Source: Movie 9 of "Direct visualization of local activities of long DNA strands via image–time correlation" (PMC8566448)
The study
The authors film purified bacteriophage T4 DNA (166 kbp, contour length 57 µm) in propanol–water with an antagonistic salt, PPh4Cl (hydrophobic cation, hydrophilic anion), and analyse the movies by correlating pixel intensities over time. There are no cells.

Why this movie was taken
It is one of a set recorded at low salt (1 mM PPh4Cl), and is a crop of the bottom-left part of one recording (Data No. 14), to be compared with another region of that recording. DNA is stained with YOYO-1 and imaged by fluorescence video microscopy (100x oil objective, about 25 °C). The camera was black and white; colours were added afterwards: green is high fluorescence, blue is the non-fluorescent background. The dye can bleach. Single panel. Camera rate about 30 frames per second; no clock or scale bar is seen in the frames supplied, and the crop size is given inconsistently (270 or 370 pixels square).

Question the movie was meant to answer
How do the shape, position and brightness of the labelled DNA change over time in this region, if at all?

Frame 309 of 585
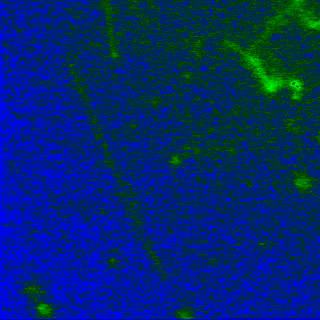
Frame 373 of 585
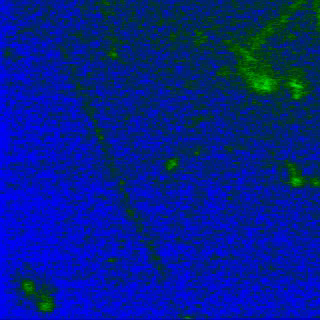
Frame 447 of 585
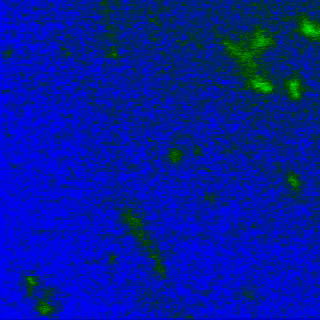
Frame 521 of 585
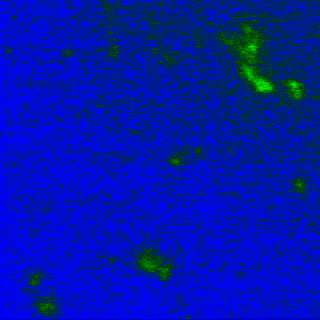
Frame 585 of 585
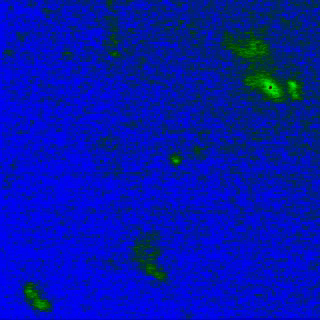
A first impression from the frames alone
Two separate stretched strands let go almost together, leaving remnants at the anchors. Seen: the left strand spans its path at frame 418, has lost its upper part by 434, and is a short thick rod by 447. The zigzag's upper strand is extended at 418 and a stub by 434. A dot stays at the left strand's vacated anchor to the end. The notes put the two releases within about 0.07 s. Inference: the remnant favours breakage beside the anchor over clean unsticking. Coincidence, a flow pulse or a light-driven process could explain the timing, but the thin upper-left strand stays extended and stuck spots do not shift, which argues against a large jolt. Light damage is plausible for intercalated DNA, but nothing here measures it.

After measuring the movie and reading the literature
Stretched DNA strands let go, leaving brightened stubs
Two stretched, dye-stained DNA strands gave way within about 0.2 s of each other and each left a newly brightened dot where it had been held, which suggests they snapped near an anchor, though not every strand does this and the shared timing is no closer than chance could give.

A long DNA molecule held at both ends can come free by an end unsticking or by the chain being cut. Unsticking should leave the vacated spot no brighter. A cut leaves a stub, which should recoil into a brighter dot.

The tests that would settle the cause (light dose, scavenger, uncropped recordings) cannot be run here, and comparing stub brightness with that lost by the strand fails because the colour display is not linear.

What is seen: the left strand is whole at frame 430 and has a free tip at 431, with a dot at its old anchor. The upper zigzag strand's anchor is cropped out here but lies in Movie 8, which proved to be the same recording in step with this one. There it is whole at main frame 428 and breaking by 429. The gap is 1-3 frames, about 0.07-0.2 s.

Both vacated anchors brightened, 10 to 25 and 12 to 44, and stayed so, while stuck control spots did not. Breakage near the anchor is therefore the better reading for these two strands, at about 70%. It is not general. Of seven releases with the vacated end in view, four left brightened ends, two left dimmer ones (the lower zigzag here, 21 to 13, and one in Movie 2) and one was mixed. Unsticking, or cutting right at the glass, must be allowed for too.

The coincidence is weaker. With three releases in this crop, two within two frames has probability 0.026; with about seven across the two crops it is 0.17, and the pair was chosen after looking. Stuck spots and whole-frame motion are ordinary at these frames. The left strand did bow strongly about 12 frames earlier, and two strands share weak motion, so a shared trigger is not excluded.

Why the strands break is untested. YOYO-1 and a 365 nm mercury lamp were used, and breakage of YOYO-stained DNA under illumination is in print. Tension and light cannot be separated here.

The paper calls the left strand 'becoming disconnected' and says a Movie 7 strand separates in two. In what I read it does not mention the second release, the timing, the stubs or light damage; Fig. 17b, on this crop, was not opened because calls ran out. What remains is a caution: correlation curves that span such releases do not describe thermal motion of intact DNA alone.

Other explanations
1. Clean unsticking or a slip between neighbouring contacts (about 25-30% for these two strands). For: 2 of 7 testable releases left a dimmer end. Against: both named anchors brightened at release.
2. A shared jolt or flow pulse (about 15%). For: the left strand bowed about 8-9 px near frame 418, and about 10 px near 280 when the lower zigzag let go; the left mid and thin strands share weak motion (r=0.29, shift test p=0.03). Against: the bow was back near its mean before 430; stuck-spot means move 0.5 px or less, within scatter; the frame-difference motion score at these frames is between -1.0 and 0.7; other strand pairs mostly no better than shifted data; the thin upper-left strand stayed whole.
3. One break causing the other (under 5%): no visible link, and the strands lie more than 100 px apart in the field.
4. Focus, bleaching, splice or display artefact (about 2%). Against: same event in the independently cropped Movie 8, no repeated frames, fixed stuck spots.
5. Chance for the timing (favoured). With 3 releases in 560 frames a pair within 2 frames has probability 0.026; with about 7 across Movies 8 and 9, 0.17, and 0.24 within 3. The pair was picked after the fact, and the count of 7 includes one poorly timed release (TR2).

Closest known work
Nearest: PMC8566448 (source; opened): same left strand called disconnected, and a Movie 7 strand splitting in two. Left as new: only the second strand's release 1-3 frames apart and the brightened anchor dots.
PMC6868158 (opened): states that intercalating dyes such as YOYO-1 cause single- and double-strand breaks under illumination, and reports some photo-induced cleavage of YOYO-stained lambda DNA without enzyme. Same: dye, DNA breaking during imaging. Differs: lambda DNA in enzyme buffer, no anchor-dot measurement in the passages read.
PMC5687005 (opened): advises low power to avoid photocleavage of YOYO-1-stained immobilised DNA. Differs: lambda DNA, super-resolution imaging.
PMC5561226 (not opened; abstract opening seen): single-molecule counting of double-strand breaks from light and gamma rays; whether DNA and dye match was not checked.
One search for simultaneous breakage of tethered DNA returned nothing close.

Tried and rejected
Duplicate or spliced frames: none. Stuck-spot jump: none beyond scatter. Whole-frame motion at release: none; the score peaks elsewhere (around 215-240, 370, 565-571), cause not identified. Common flow from strand deflections: weak. Automatic change points: upper zigzag 426 against 428-429 by eye; Movie 8's TR2 169 against a kymograph loss about 190-205. Fluorescence balance: fails on this display (37.7k against 51.6k). My first draft said blobs were left at both ends in 3 of 3 other movies; the numbers in a check support a lasting gain at both ends in 2 (Movies 2 and 4), with Movie 7 mixed, and Movie 2 also holds a counter-example.

